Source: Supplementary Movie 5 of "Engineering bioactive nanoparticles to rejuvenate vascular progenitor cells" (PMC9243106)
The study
The authors work with human endothelial colony-forming cells (ECFCs), vascular progenitors isolated from umbilical cord blood, from uncomplicated pregnancies or pregnancies with gestational diabetes. They attach liposomal nanoparticles, about 150 nm wide, to the cell surface through maleimide-thiol coupling. The particles carry either the TGF-β inhibitor SB-431542 or vehicle only, and the authors test how the cells then behave.

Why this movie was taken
It is one of four time-lapse movies (normal or diabetes-exposed cells, vehicle or drug particles) of a 2D assay on Matrigel used to assess vasculogenic ability. This one shows normal ECFCs with vehicle nanoparticles, so no drug. Single panel: grey is brightfield. An orange-red signal is overlaid; the nanoparticles are made with the red lipid dye DiI, so this is probably their label, but the movie legend does not say so. The printed clock runs from 0:00 to 10:00, in hours after plating. Scale bar 1000 µm.

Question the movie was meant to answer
How do the shape, position and arrangement of these cells on Matrigel change, if at all, over 10 h, and with what timing?

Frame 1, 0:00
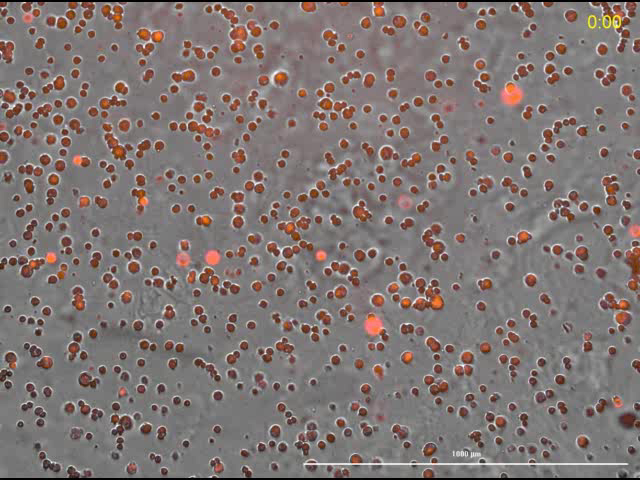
These endothelial colony-forming cells, progenitors from cord blood, have just been plated on Matrigel, a soft basement-membrane gel rich in laminin and collagen IV. In other work, endothelial cells on this gel bind it through integrins, spread and pull on it with actomyosin. Matrix tension and contact with neighbours then guide them into cords joined by VE-cadherin junctions, a network resembling early vessel assembly. This assay asks whether normal cells still do this with particles coupled to surface thiols. Because these particles carry no SB-431542, TGF-β receptor signalling is not being blocked, and the movie serves as a reference for the drug-treated and diabetes-exposed cells.

At 0:00 the cells are still in their suspension shape: almost all are round and sharply edged, with no visible protrusions, elongation or cords, so spreading has not visibly begun. They lie scattered across the gel as singles, pairs and small clumps, and the short rows probably reflect how they settled rather than organised alignment. Nearly every cell carries the signal, probably DiI in the particles, so labelling looks widespread, but its brightness varies, perhaps through unequal particle load or clumping. The few blurred, bright bodies are probably labelled cells or aggregates above the focal plane, not yet settled.

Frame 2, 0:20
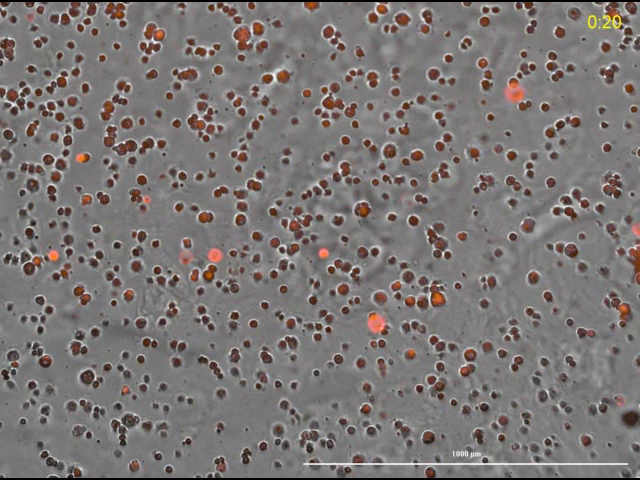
The cells are probably in the early attachment phase, making their first integrin contacts with the gel before much actin-driven spreading. Nearly all are still round with sharp edges after 20 min, and no cords have formed. Many neighbours keep their relative places, but some singles and pairs have shifted by about a cell diameter, and a few loose groups have become tighter or rearranged. This could be early adhesion and cell-to-cell pulling, or simply settling and rolling of weakly attached cells; two time points cannot separate these. In a couple of clumps, cell margins look less smooth, with short, fine projections, perhaps the first protrusions testing the matrix and neighbours, though too few to call spreading under way.

Several blurred bodies persist, so not everything has settled into the cell layer. The probable DiI signal is dimmer in many cells, but focus, bleaching or display scaling could cause this, so it does not establish particle loss.

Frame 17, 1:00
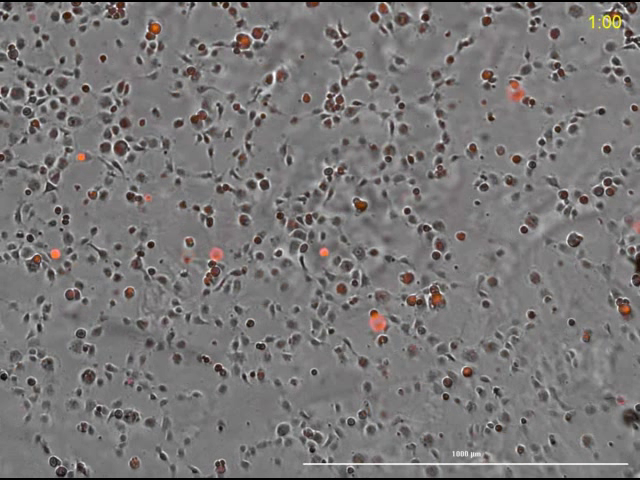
The cells are now adhering, spreading and starting to link up. By 0:40 some had lost their sharp round outline and a few bore short projections. The larger change came between 0:40 and 1:00, when many became flattened, angular or spindle-shaped with tapered processes. This probably reflects integrin adhesions maturing enough for actin to push out protrusions and myosin to pull against the gel. Some processes reach neighbours, and a loose row of round cells has become a thin beaded chain, so early placement seems to seed some cords. Spreading is uneven, with many cells still round and no closed network.

The probable DiI signal in cells has dropped to about a fifth of its 0:00 level. Most of that fall came by 0:40, while most cells were still round, so flattening cannot be its main cause; bleaching, focus, display scaling and particle uptake or loss remain possible. From 0:40 to 1:00 elongated cells fade more than round ones, so thinning may add a little. The bright blurred bodies have barely moved in an hour, so they are probably held at another depth in the gel rather than still settling, as I suggested earlier.

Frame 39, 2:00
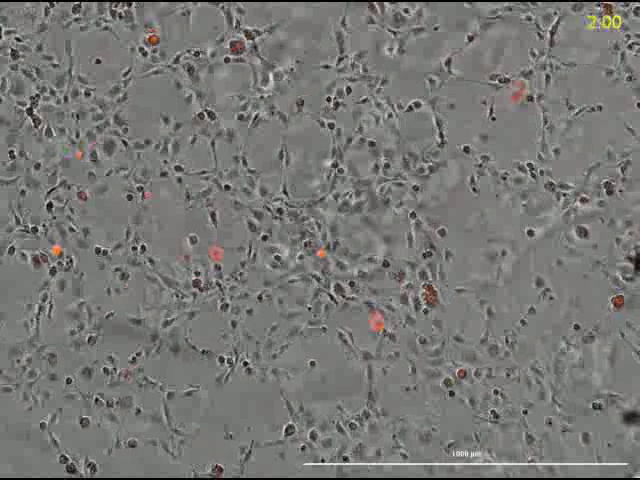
The cells have moved from individual spreading to collective patterning. By 1:20 spindle shapes were common, by 1:40 neighbours were lining up end to end in short arcs, and by 2:00 thin cords border rounded, nearly cell-free spaces, one almost fully ringed near the centre of the upper half. Cells have left these spaces for their edges, so migration and pulling, rather than settling positions alone, now shape the pattern. Probably actomyosin tension aligns the matrix between cells, which then guides their elongation, while cadherin contacts hold them together; neither is visible here. The network is immature: cords are mostly one or two cells wide, gaps remain, the right side is sparser, and some cells are still round.

The probable DiI signal has nearly gone from most cells, while the stationary blurred bodies keep roughly half or more of theirs. That difference is weak evidence, because the bodies start near saturation and most of the cells' loss after 1:00 happens within the single 1:20 image, where video compression strips faint colour. Particle loss remains unproven.

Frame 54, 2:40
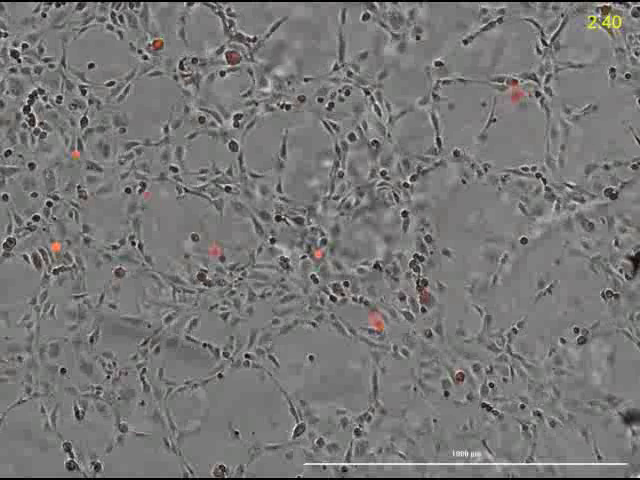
The cells are extending and remodelling the network at the same time, so cords are still provisional. Spindle cells join end to end into longer strands: on the sparser upper right, a thin bridge seen at 2:00 has become a cellular cord tying two upright cords together, and more rounded spaces are now bordered in the upper left and lower half. Yet the nearly complete ring in the upper centre did not last. Its lower arc loosened by 2:20, and by 2:40 the strand along its left side stands as a short remnant between two merging spaces. Probably actomyosin tension strengthens well-anchored cords, while weakly attached ones thin or let go and their cells join neighbouring cords, though individual cells cannot be followed across 20 min steps.

Many cells in the middle and lower right remain unaligned, and some are still round. A labelled round-cell clump right of centre has loosened and dimmed, while the blurred bodies stay put and bright.

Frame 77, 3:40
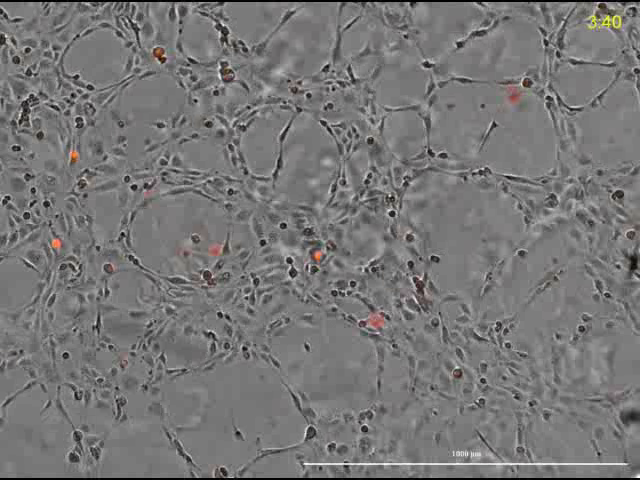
The cells are consolidating the network: loose borders are becoming continuous, taut cords, while thinly attached strands change their anchors. Around the large space left of centre, scattered cells along the left side line up by 3:20. By 3:40 they join a multi-stranded upper arc and a smooth lower-left arc, leaving only the lower right side poorly defined. On the upper right, a curved cord rounds off a new small loop, and the cords bordering the larger space below it look straighter and more continuous. Probably actomyosin tension, balanced across cell junctions and gel anchorage, straightens these borders.

I treated the short strand in the upper centre as a leftover, but it has lengthened and now reconnects at both ends, so partial failure can be repaired. Inside the upper right space, the cell on a strand hanging from the upper cord has moved toward the lower cord; by 3:40 it is a spindle with only a faint upper thread and a lower process that stops short. Right of the lower central space, a strand that rose from the cells below with a free top at 3:00 now hangs from the upper border and ends just short of those cells. The round-cell clump at far left still has not spread, and much of the lower right remains unaligned.

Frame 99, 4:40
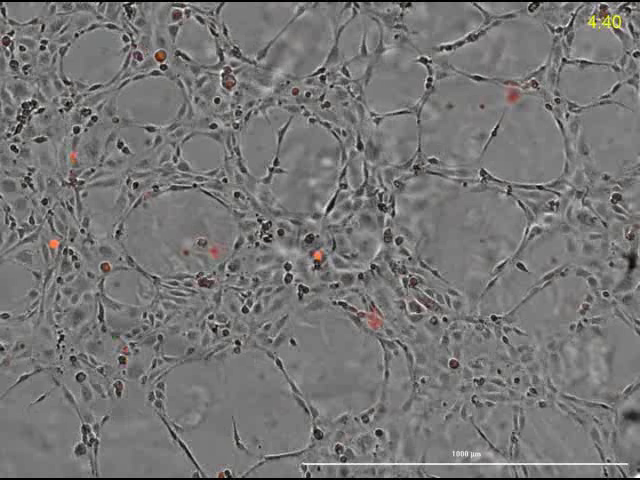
The cells are now opening new spaces inside crowded regions as well as tightening old borders. In the upper left, a loosely outlined area becomes a compact ring by 4:40, and a smaller loop opens beside it; another appears below the large space left of centre. Cells crowded there have rearranged to the edges, probably because actomyosin tension pulls them and the gel into the surrounding cords. Right of centre, a curved cord now borders a large space, and separate spindles below it join into an arch, so alignment is reaching part of the lower right.

The spindle in the upper right space gains a second anchor: its lower process nears the lower cord at 4:00 and meets it by 4:40, while a fine upper process still points to the upper cord. The repaired upper-central strand looks weaker again, with a ragged, branched lower end. A few clumps near the centre turn dark and knobbly from 4:20, perhaps blebbing, dying cells or just rounded aggregates; brightfield cannot tell.

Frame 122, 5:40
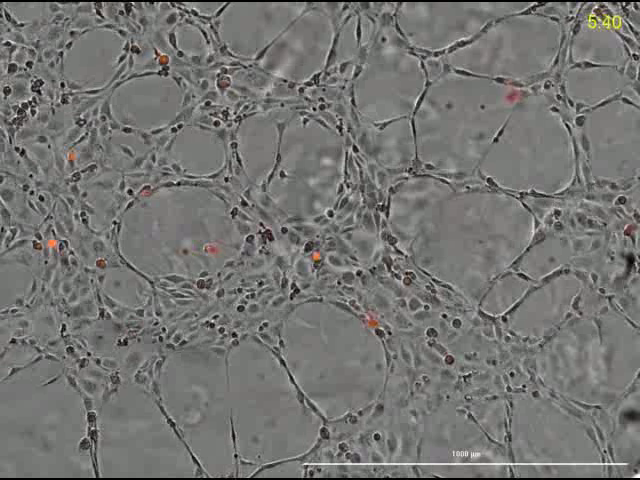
The cells are now closing whole loops, so the network is becoming a mesh of smooth-edged spaces. Below centre, a space with an open lower side and a split right border becomes a nearly complete ring. Right of centre, cells along the lower edge of the large space join the arch at a sharp node by 5:20, enclosing a small new loop. Smooth, rounded borders fit actomyosin tension shared along connected cells, though tension itself is not visible.

Cells also still bridge gaps: the short spindle in the lower-left space now belongs to a long, thin strand crossing it, evident by 5:00. Breakage continues too. A side branch in the upper right loses its left anchor by 5:00, merging two spaces. The upper-central strand I called weaker has instead lengthened and regained its lower contact, so its ragged end was probably remodelling.

Many round clumps at far left and crowded cells at lower right remain outside cords.

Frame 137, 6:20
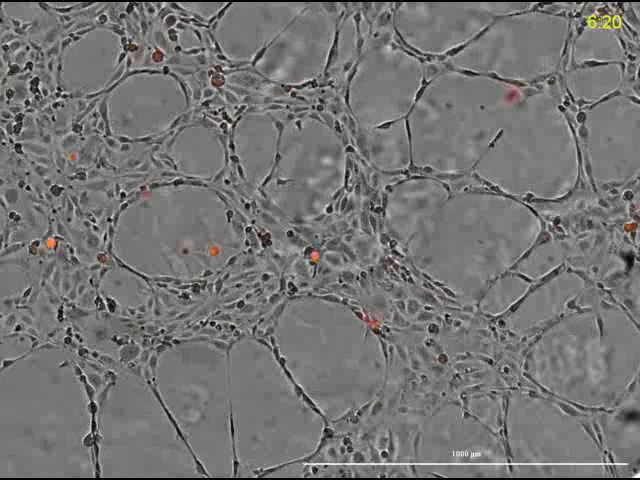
The cells are extending the mesh into the lower right, the region slowest to organise, while shedding weak links elsewhere. Scattered cells and strands there now line up around a large, nearly complete loop by 6:20, so alignment is late rather than absent; crowded cells left of it remain disordered. Probably neighbouring cords provide anchorage and tension that recruit these cells into the border.

In the lower-left space, the long crossing strand becomes straighter and more continuous, but its side link to the curved cord near its base is gone. The spindle in the upper right space lets go of the upper cord: its fine process still reached that cord at 5:40, ends freely at 6:00, and has drawn back to a blunt end by 6:20, while a thread holds it to the lower cord. Probably the thin contact failed under actomyosin pull and the process then retracted. The sharp node right of centre also looks weaker, its left-hand cord thinner. Most large loops barely change, so remodelling is becoming more local.

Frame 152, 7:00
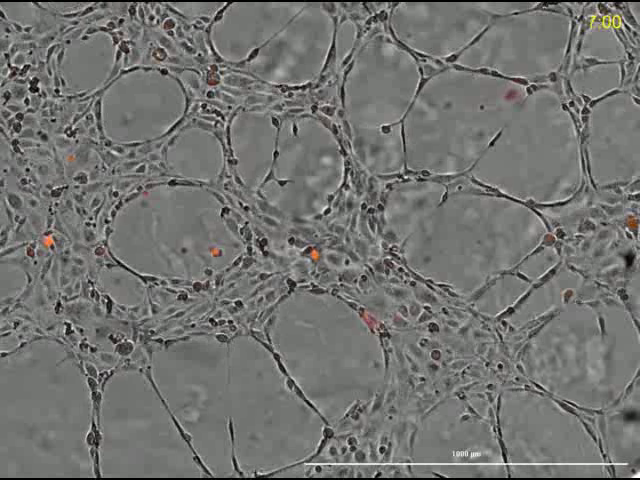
The cells are still sharpening well-anchored loops, while sparse links thin or retract. On the left, the compact upper ring rounds up and widens to about 250 µm, the small loop below the large space looks rounder, and cells at the far-left edge now line up along a curved border, so alignment is reaching even that crowded region.

The long strand in the lower-left space, which I called more continuous, has thinned: by 6:40 the spindle's upper process has drawn back, leaving only a hair-thin thread above it. The cell body itself stays in place and remains tethered below, so probably actomyosin retracted the process along a surviving thread of matrix or membrane. The free-ended side branch in the upper right also ends in a rounded cell by 6:40, as expected once a cell loses attachment. The ring below centre has loosened at its lower right.

The upper right spindle again puts out a faint tip toward the upper cord, but it does not visibly reach it, so the release there holds.

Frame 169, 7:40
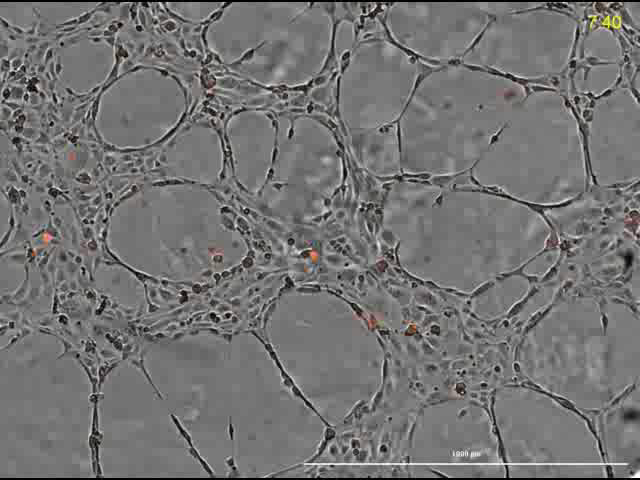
The cells are thinning their long, sparsely populated strands while tightening borders backed by many neighbours. In the lower left, the oblique cord left of the spindle strand still spanned its gap at 7:20, already slender in its middle. By 7:40 its cell material has drawn apart into an upper stub and a lower segment with tapered facing ends, leaving roughly 60 µm with no visible link, although a thread too thin for this compressed video could remain. Probably actomyosin pull exceeded cell-cell or gel adhesion where few cells shared the load. The upper right spindle keeps its tether to the lower cord and a short free tip; its tether fades and clears within the 7:40 image itself, so that is a compression effect rather than a release.

Elsewhere, the upper-central strand joins the border below and completes a narrow loop, and two parallel cords right of centre now enclose a rounded space. The ring below centre, which I called loosened, has regained a more continuous lower-right border, so remodelling includes repair.

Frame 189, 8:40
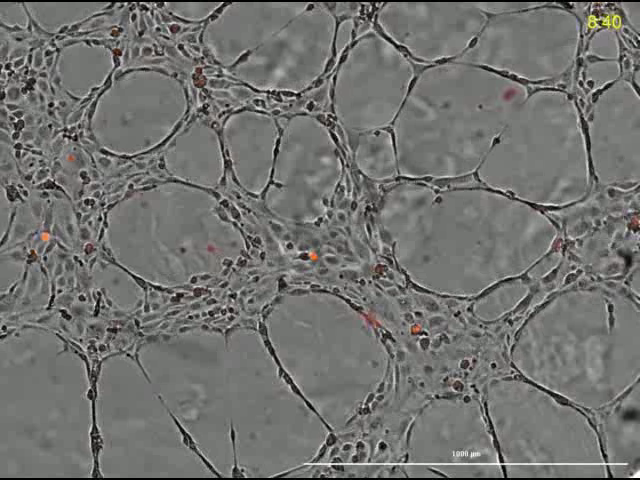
The cells are still rebuilding a few thin links, and the side branch in the upper right regains an anchor. Its rounded end cell sends a fine process back to the left and, by 8:40, this meets a flattened cell on the left cord, so the two spaces that merged at 5:00 are divided again. In the lower left, a slender link bridges the parted oblique cord by 8:00 and is still faintly there at 8:40. Probably the cells re-extend actin-based protrusions along matrix strands left under tension; in the oblique cord a thread too thin to see could also have persisted.

The upper right spindle stays tethered to the lower cord, but its free tip has shrunk and its body is rounding by 8:40. A small loop right of centre closes, and the large lower right loop gains a smooth, nearly continuous border.

In the large space left of centre, a stray round cell shifts to the lower right edge while the blurred labelled body beside it stays put, fitting the idea that such bodies lie outside the moving cell layer. Most other loops hold their shape, some widening slightly.

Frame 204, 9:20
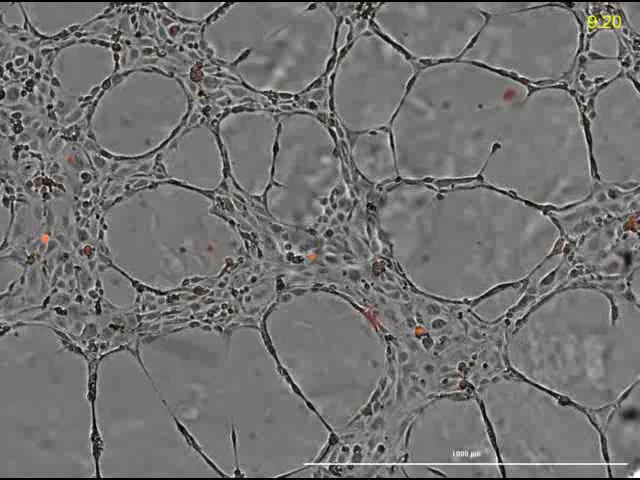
The cells now hold a largely stable mesh, and most of what still changes is at links carried by one or two cells. In the upper right, the regained contact of the side branch strengthens, broadening into a small triangular sheet against the left cord. The upper right spindle rounds up fully while still tethered to the lower cord, probably because a process without a far anchor retracts. The lower-left oblique cord keeps its slender link. The fine strand across the upper space left of centre and the thin cord along the top right show only in pieces, but they lie near the limit of this compressed video, so no break can be claimed.

Where cells are plentiful, they still build: those in the lower right line up into a clearer arch meeting a dark node, and the small space below the large left-hand one gains a smoother edge. One cell in the lower right cord bulges into a round shape by 9:00 and shows the probable DiI signal at 9:20; loosening, dying or preparing to divide could each round it.

In the crowded far left, a dark clump becomes larger and more knobbly, perhaps from blebbing or dying cells, though compaction of living cells could look similar.

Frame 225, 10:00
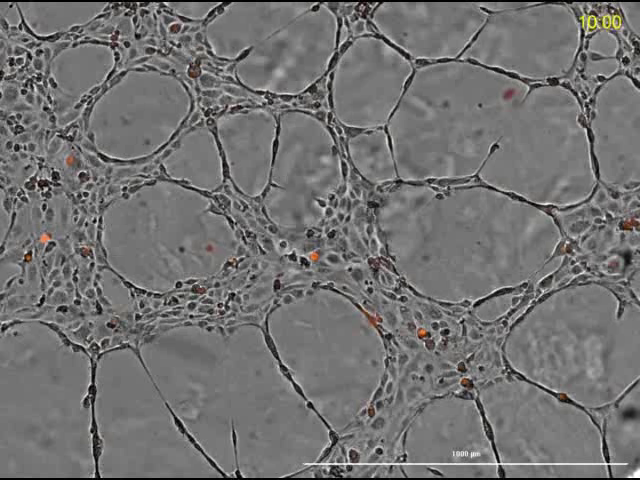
The cells end the 10 h with a stable mesh whose weakest links are holding. In the upper space left of centre, the fine strand from the blunt spindle shows again along nearly its whole earlier path, and the thin top right cord is continuous, so both probably never parted. The regained side branch in the upper right now sits on a broad triangular base, and the lower-left oblique cord still spans its former gap, its lower cells reaching further along it. The upper right spindle regains a fine, free tip, so unanchored cells still probe with new protrusions. Most large loops hold their shape, suggesting well-populated cords share the load. The far-left clump now resolves into separate dark round bodies, so its 9:20 enlargement was not a sustained change.

The probable DiI signal is now clear in several cord cells, including the rounded one in the lower right cord. There it switched on within the single 9:20 image, so compression had hidden it, and the earlier fading is weaker evidence of particle loss.

Overall, spreading by 1 h, cords by 2 h and local remodelling from about 6 h show that these particle-treated cells can still self-organise.

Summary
These endothelial progenitors turn scattered cells into a network by adhering, spreading, linking and then remodelling. Probably integrin adhesion, actomyosin pull, matrix tension and cadherin junctions drive this, but none is visible here; in other work, endothelial networks fail to form when myosin II or ROCK is inhibited (PMC6327038). The cells stay round at 0:00-0:20, spread unevenly by 1:00, and border cell-poor spaces with thin cords by 2:00. From 2:40 to 5:40 they straighten cords, bridge gaps and close loops, while some weak strands fail and neighbouring spaces merge. The lower right organises late, with a large loop nearly complete by 6:20. From then on most large loops hold their outline but several keep widening, the upper left ring from about 210 µm across at 5:40 to 280 µm at 10:00. Other change concentrates in thin links: the lower-left oblique cord parts visibly by 7:40 and shows a slender link by 8:00, and an upper right branch that lost its anchor by 5:00 regains one by 8:40. At 10:00 the cells form a mesh of smooth-edged spaces, many about 300-600 µm across, joined to broad crowded patches at left and centre. The cells show cord assembly; lumens or perfusable vessels cannot be judged.

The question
Clearly for the general course, partly for detail. The cells change from round (0:00) to angular or spindle-shaped (1:00), align end to end around emerging spaces (2:00), build taut cords and closed loops (5:40), and end in a largely stable mesh (10:00). Shape changes mainly within the first 2 h, connectivity until about 6 h, space size and thin links to the end; some cells remain round or in crowded patches. Crowding, 20 min steps, lack of a membrane marker and video compression, which makes fine threads and faint signal come and go, prevent tracking of individual cells or junctions. Companion movies of drug-treated normal cells and of diabetes-exposed cells also end in meshes by eye, but single fields, and no uncoated cells, cannot show whether particles, drug or diabetes alters this course.

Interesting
1. Cells rebuild or keep thin links along nearly the same path. The upper right side branch rejoins the left cord by 8:40, and the lower-left oblique cord shows a slender link by 8:00 across its 7:40 gap. Aligned matrix or unseen threads may guide them. The branch repair is clear; the oblique cord may never have parted fully, and the mechanism is a guess. Test: image membrane-labelled cells on fluorescent laminin, and cut cords with a laser with or without myosin inhibition.

2. Crowded cells at left and centre persist as broad patches, while sparser regions resolve into cords around widening spaces. Local density may set which form they take; in other cell types, cell-free holes on Matrigel grow more slowly at higher density and when myosin II is inhibited (PMC6834294). The pattern is fairly clear, the cause uncertain because gel thickness may vary. Test: pattern seeding density on uniform gels and measure gel displacement.

3. The cell-associated signal, probably DiI, falls to about a quarter by 0:40, before most cells spread, and the companion movies show a similar early fall. Flattening therefore cannot be the main cause; bleaching, display scaling or early loss or uptake of particles might be. At 10:00 much of what remains sits in round cells outside cords, so heavy load might also hinder spreading. Confidence is low, given compression and focus. Test: sort cells by particle load, then track raw fluorescence, viability and cord entry.

